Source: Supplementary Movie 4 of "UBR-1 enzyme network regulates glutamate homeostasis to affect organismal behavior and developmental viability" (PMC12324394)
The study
The authors use C. elegans to ask what the ubiquitin ligase UBR-1, whose human counterpart is linked to Johanson-Blizzard Syndrome, does in behaviour and development. They combine mutants, locomotion assays, imaging, proteomics and drug tests.

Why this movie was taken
It records locomotion on solid media, which the authors call low-intensity, to set beside their assays of swimming in liquid. A companion movie shows wild-type animals on plates. The animals here are adult ubr-1(tm5996) mutants; the allele is an out-of-frame deletion with an early stop, a likely molecular null. Adults were moved to a fresh plate, left for 2 min, then filmed for 2 min with a colour camera on a stereoscope. Single panel, transmitted light, no fluorescent marker. No clock is printed. The scale bar reads 200 pixels; no physical length is given.

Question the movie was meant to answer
How do ubr-1 mutant adults move on a solid plate, and how does this compare with wild type?

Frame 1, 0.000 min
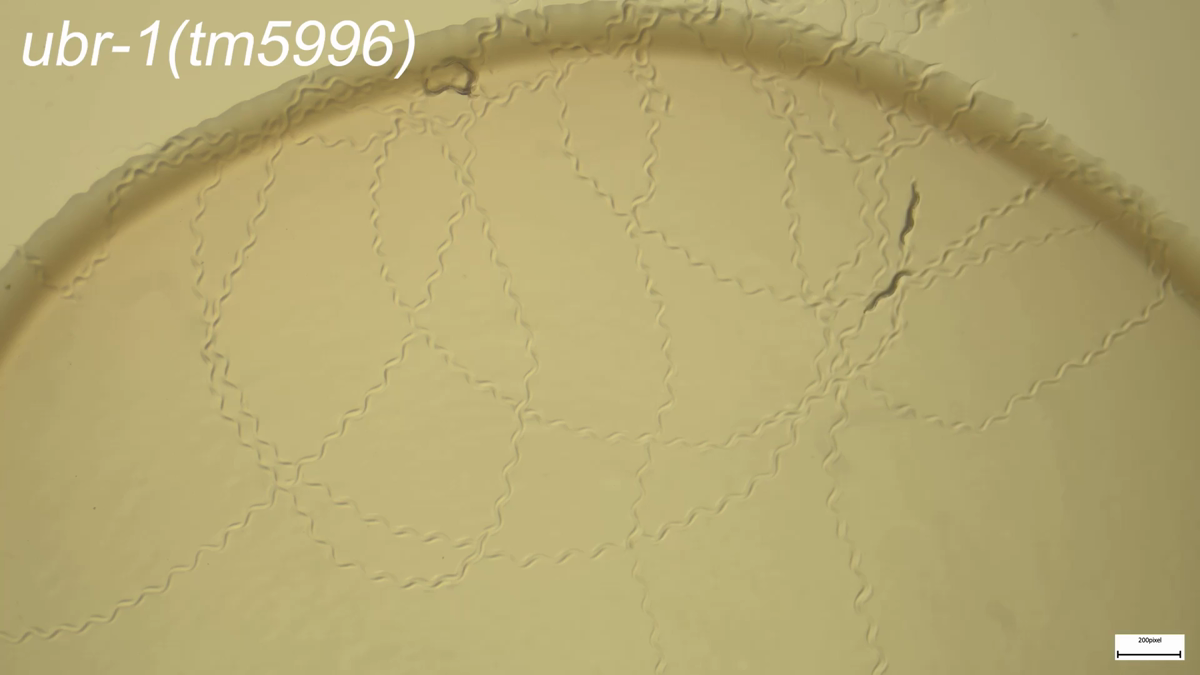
The system is the locomotor circuit and body of adult *C. elegans* crawling on agar. An adult lies on its side and passes dorsoventral bends along its length. Cholinergic motor neurons contract muscle on one side while GABAergic neurons relax the other, and stretch feedback helps carry the wave along the body. The surface film presses the animal into a groove that resists sideways slip, turning the wave into thrust.

UBR-1 is an E3 ligase of the N-degron pathway. Earlier work linked its loss to raised glutamate and stiff, poorly bent reversals. The film asks whether these likely null animals can sustain crawling, a milder demand than swimming.

Two adults lie close together among older tracks, both slender and extended with shallow, alternating bends, so neither is coiled or rigidly straight. A curled dark form near the thick rim may be a third animal. The tracks were laid before filming and run for many body lengths as regular, small-amplitude waves, some crossing the rim. Mutants that made them could therefore produce rhythmic, propagating bends, although the tracks reveal neither speed nor reliably the direction of travel. Whether these animals are moving now, or differ from wild type, cannot be judged from one frame.

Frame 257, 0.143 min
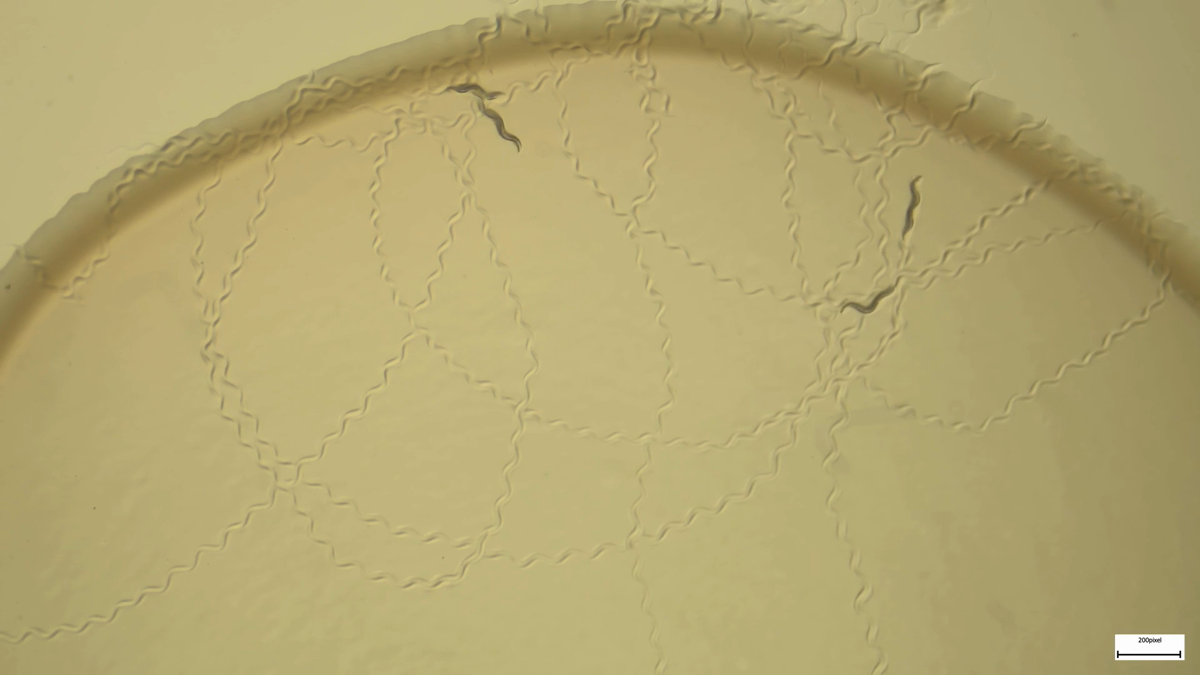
At least two of these mutants are crawling, so loss of UBR-1 leaves the motor circuit able to drive propulsion on agar. The curled form at the rim now resolves into two adults, rather than the single animal suggested earlier. One emerges steadily from the contact and advances about a body length in 8.6 s, its body keeping alternating bends. This fits motor neurons passing bends from the leading end, probably the head, toward the tail. Its partner also unbends and draws away from the rim.

Of the original pair, the lower adult advances by less than half a body length, and its front swings onto a new heading, probably because the head and neck muscles bias the bend to one side. The upper adult barely shifts. The thick rim is probably the edge of a bacterial lawn, where feeding animals often slow or dwell, so its stillness need not be a motor defect. No sustained reversal is evident, so the stiff-reversal phenotype remains untested here.

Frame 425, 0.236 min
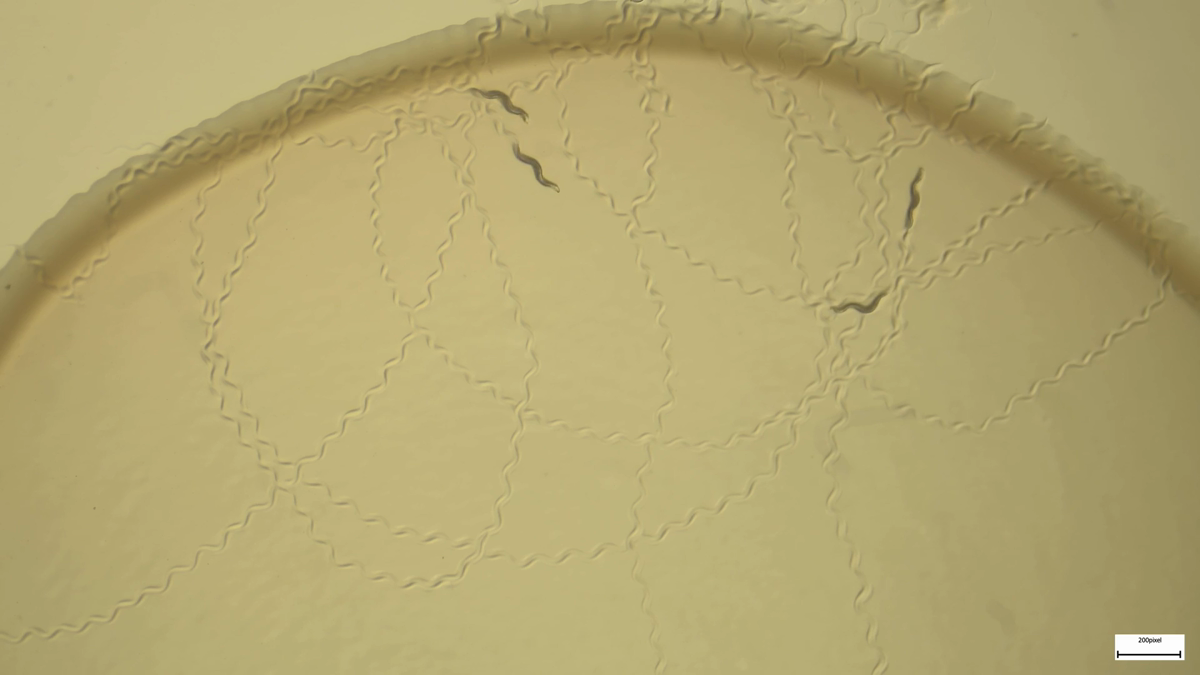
The motor circuit of the leading mutant sustains propulsion. Over 5.6 s this adult glides nearly a body length further from the rim without a visible pause or reversal, and its rear end now lies close to where its front began. Its bends stay alternating and the body follows much the same path, so muscle waves are probably travelling backward at about the rate the body advances, with little slip in the agar groove.

Its partner has also engaged in travel. Its front turns away from the rim and the body follows, covering roughly half a body length. The two adults now separate on similar headings.

The other pair creeps apart by only a small fraction of a body length each, so the upper adult, nearly still earlier, is not paralysed. With one genotype giving such different speeds, behavioural state, such as dwelling versus roaming on food, probably contributes. Variable mutant effects remain possible, and only the wild-type companion can show whether these speeds are reduced.

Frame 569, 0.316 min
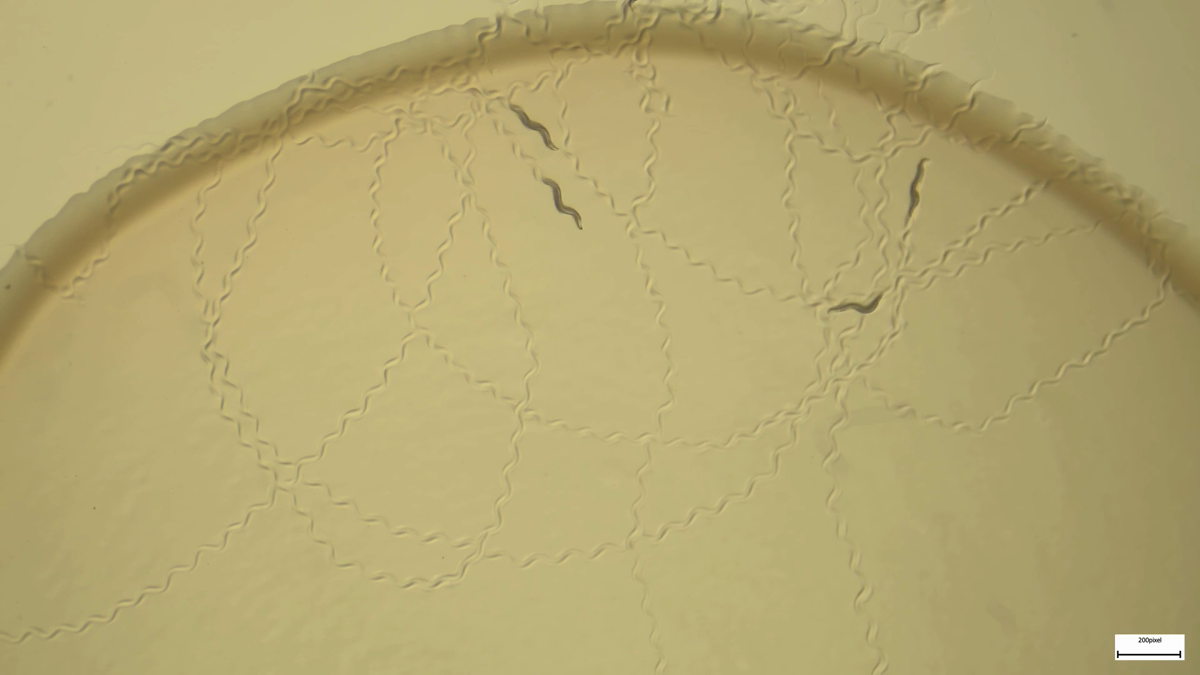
The motor circuits of both travelling mutants now sustain forward crawling at nearly the same pace. The former follower has cleared the rim, and each adult advances about two-thirds of a body length in 4.8 s without a visible stop or reversal. Its gain suggests that the earlier lag reflected turning and breaking contact rather than a fixed limit on its muscles. It keeps to its own path beside the leader's.

The leader presses a fresh wavy groove into the surface behind it, supporting low slip: each segment probably bends where the one ahead bent as contraction passes tailward. Bend positions shift along both bodies while the animals stay slender, showing repeated alternation rather than rigid gliding.

The other pair remains slow. The upper adult inches toward the rim and the lower one barely shifts, its bends shallower, consistent with dwelling or weaker drive. Reversal control still goes untested.

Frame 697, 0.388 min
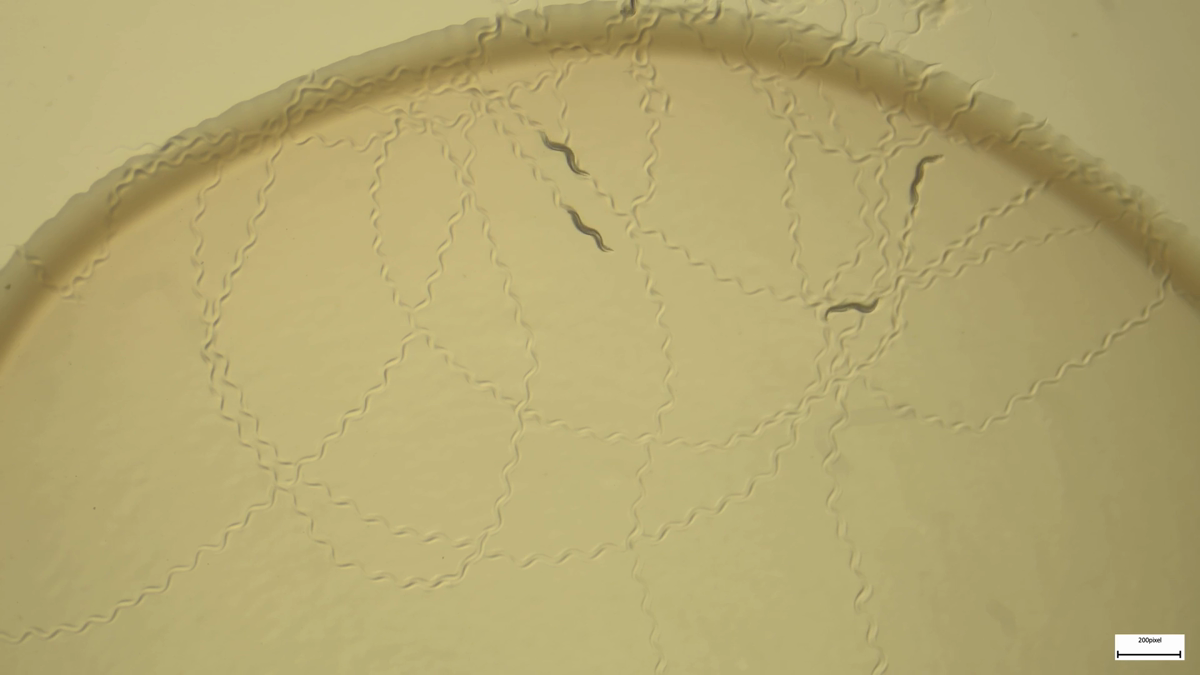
The two travelling mutants hold a steady forward gait, so their motor circuits are repeating the bend cycle without a visible stop or reversal. Each covers about 0.6 body length in 4.3 s, essentially the previous pace, while keeping alternating bends. The follower now advances into an older wavy track. This groove may help hold its body against sideways slip, but the leader matches its speed beside it while leaving its own fresh trail, so propulsion does not seem to depend on a ready-made groove.

The upper adult of the slow pair gains roughly a quarter of a body length toward the rim. Its leading end hooks to one side while the rear is drawn after it, suggesting that a new front bend is steering forward movement. The lower adult only creeps, but its leading end bends over and its midbody reshapes, so its muscles remain active. Low travel drive, from dwelling or the mutation, fits better than paralysis.

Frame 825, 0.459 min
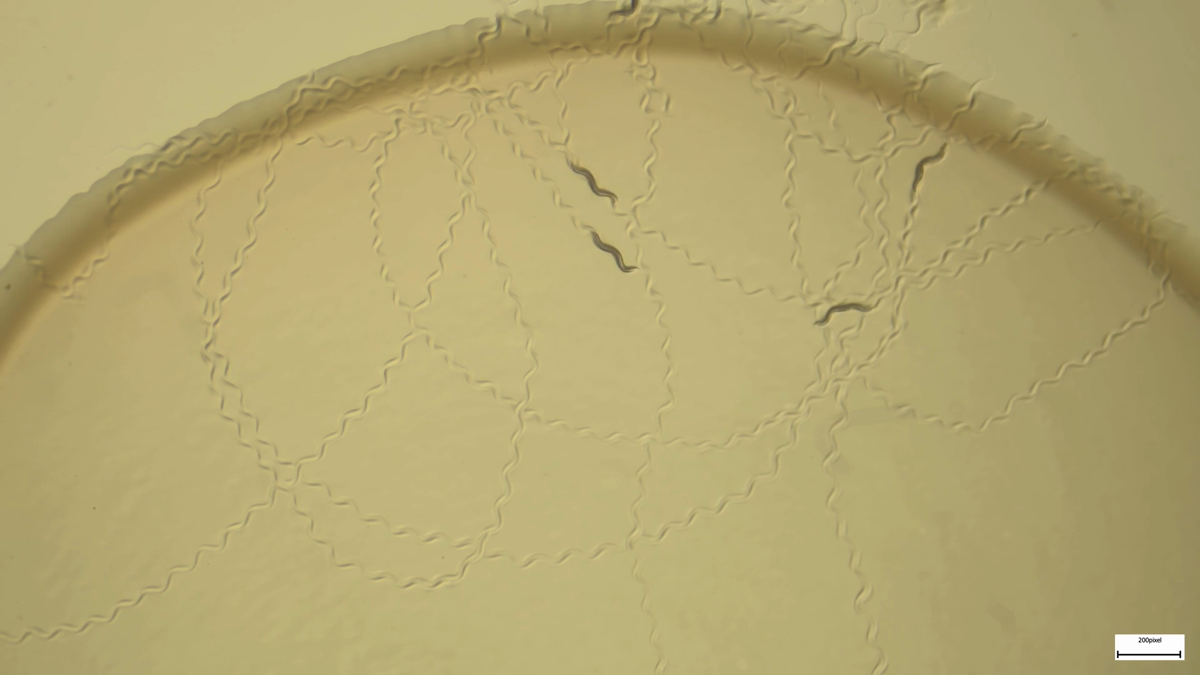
The leading mutant's motor circuit completes a little more than one bend cycle in these 4.3 s, at about 3.5 s per cycle. Its front end swings to one side and back while the body advances about half a body length, slightly less than before, so its pace eases without a pause. The distance per cycle, about 0.4 body length, is close to one wavelength of its posture. This supports the low-slip reading: each head bend probably passes tailward almost fixed to the agar, and stretch feedback along the motor neurons may help carry it. The follower gains slightly more than half a body length in the same gait. Neither reverses, even as the leader's front meets an older track.

The lower adult of the slow pair now does more than reshape. Its leading end bends down and extends, and the rest follows by about a fifth of a body length. The upper adult advances similarly toward the rim as its hooked front opens out. Both therefore convert bends into slow travel, which further weakens paralysis as an explanation, though dwelling and weaker drive remain inseparable here.

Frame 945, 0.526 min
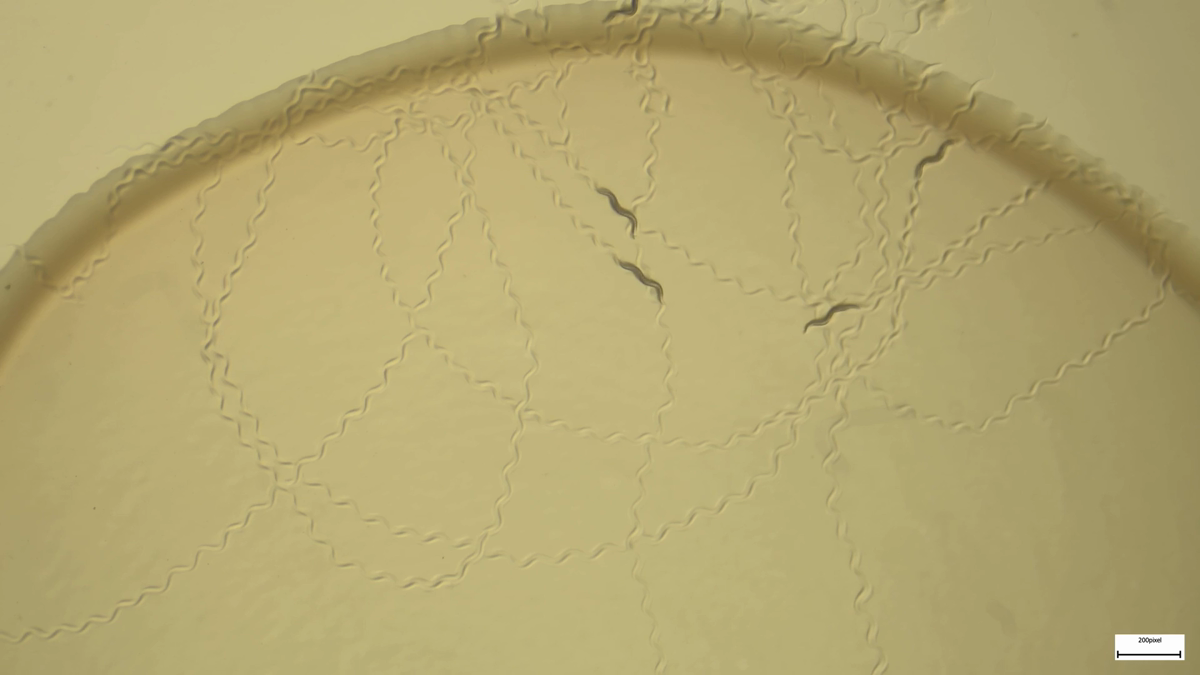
The two travelling mutants keep the forward motor programme running, each covering about 0.6 body length in 4 s, with no visible stop or reversal. The leader's front swings across and back in roughly 2.6 s, then begins another sweep. Its cycle is shorter than the 3.5 s or so of the previous interval and its pace rises with it, so this animal probably sets its speed largely through the rhythm of bending. It gains about 0.4 body length per cycle, close to its posture's wavelength, so slip still appears low.

The leader's front now bends into an older track, and the follower's turns more steeply at a track junction. Head motor neurons are probably biasing the bends, perhaps guided by the grooves, though coincidence is possible.

Both slow adults again advance about a fifth of a body length. The lower one's single arch becomes an S and the upper one's hook opens as its midbody bends, showing that alternating contraction continues at a lower rate. This suggests low drive or dwelling rather than failed coordination.

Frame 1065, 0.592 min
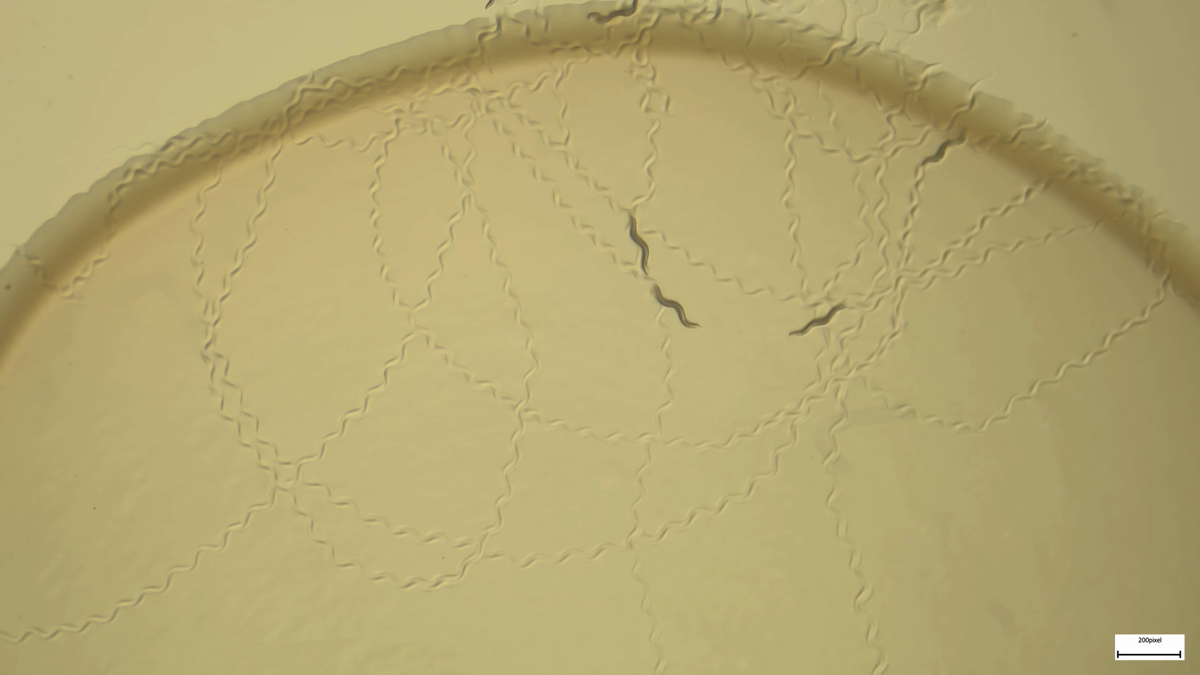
Forward drive continues in both travelling mutants, and the leader's head circuit repeats its rhythm. Its front sweeps sideways, back and sideways again in about 2.6 s, matching the earlier cycle, while the body advances roughly two-thirds of a body length. The leader crosses the older track it had met and carries on along its own heading, which weakens my earlier suggestion that grooves were guiding it.

The follower gains slightly less ground as its front bends steeply and the rest of the body follows round. This brings its leading end almost to the leader's tail. Head and neck motor neurons probably biased this turn; a response to the leader or its trail is possible, but coincidence would look the same.

Both slow adults again creep about a fifth of a body length, with alternating bends, so their low output is persistent but coordinated. At the outer rim another adult extends further into view, reshaping its body. No clear reversal occurs in the animals that can be followed.

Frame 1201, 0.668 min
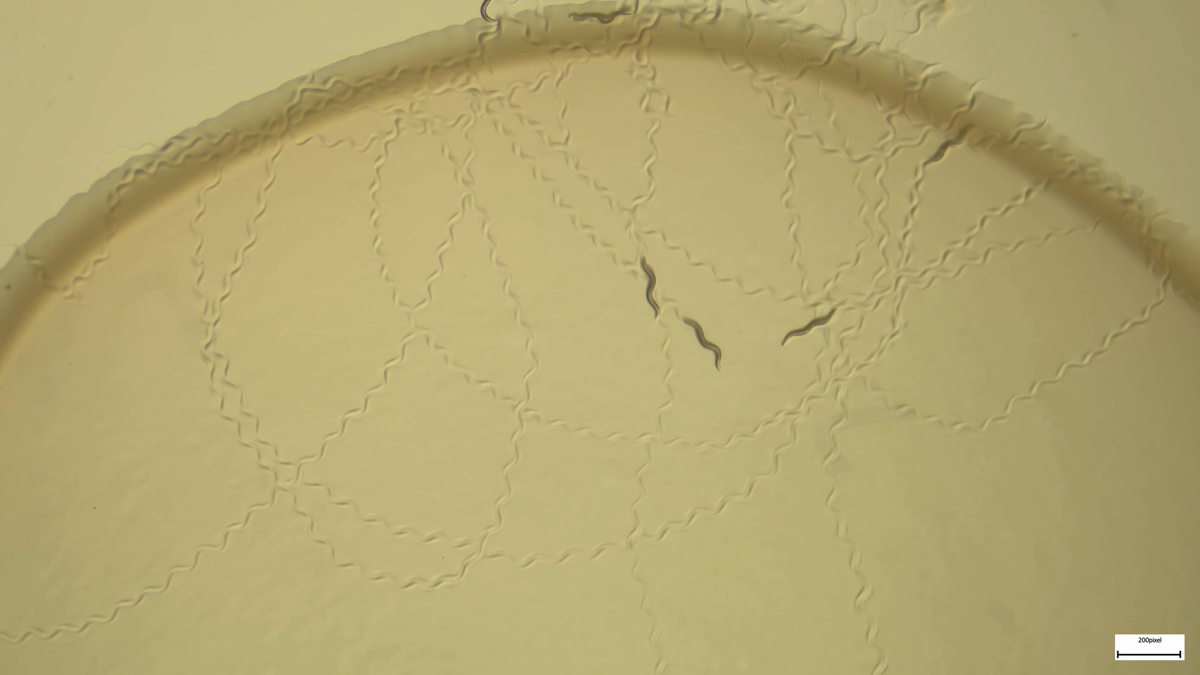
Forward drive persists in both travelling mutants, each gaining about two-thirds of a body length in 4.6 s with no visible stop or reversal. The leader's front swings aside, back and aside again, at roughly 2.8 s per cycle, so the head and body circuits are holding a stable rhythm over repeated cycles.

The follower does not stay behind the leader. Its front diverges from the leader's fresh trail and aligns with the older track that the leader crossed. This weakens the idea that it was following its neighbour. The groove may be guiding this animal, although a chance heading fits equally well.

The lower slow adult creeps forward nearly a fifth of a body length as its front curls and partly reopens, while the upper one gains slightly less at the rim. The outer-rim adult creeps along the ridge at a similar low rate, its body thrown into alternating bends behind the same leading end. This is slow, coordinated travel, probably forward. A second outer-rim adult brings a strongly curved leading end into view.

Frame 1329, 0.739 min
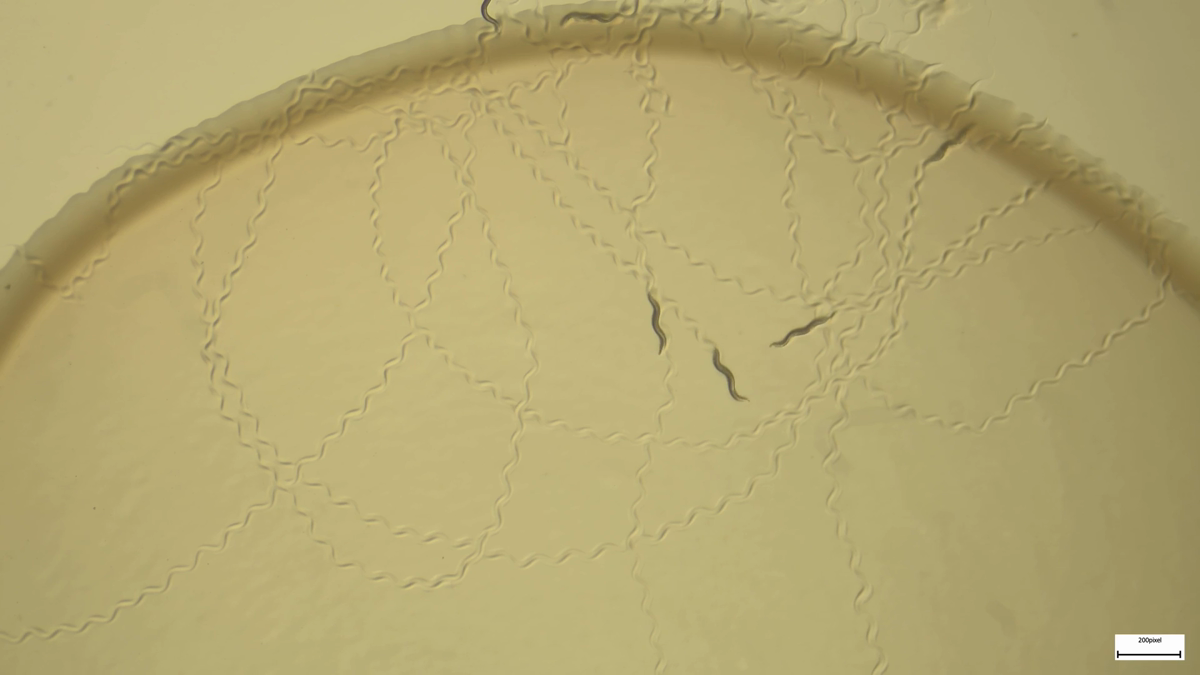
The forward motor programme still holds in both travelling mutants: over 4.3 s each gains about 0.6 body length with no visible stop or reversal. The leader's front hooks to one side, swings back and hooks again in about 3 s. This is close to its earlier cycle, so its head rhythm and the tailward bends that follow remain stable while it crosses a surface without older tracks.

The follower keeps running beside or along the older track, separating further from the leader's trail. Its pace is unchanged, so if the groove is engaged, it may be steering the animal or limiting slip but does not noticeably speed it up.

The lower slow adult creeps forward just under a fifth of a body length as its curled front extends. The outer-rim adult matches it, moving about a fifth of a body length along the ridge with the same end leading and pressing a wavy groove behind it. Low-speed but coordinated crawling is therefore shared by at least two mutants. The upper adult straightens at the rim with little net travel, which still fits dwelling or weak forward drive.

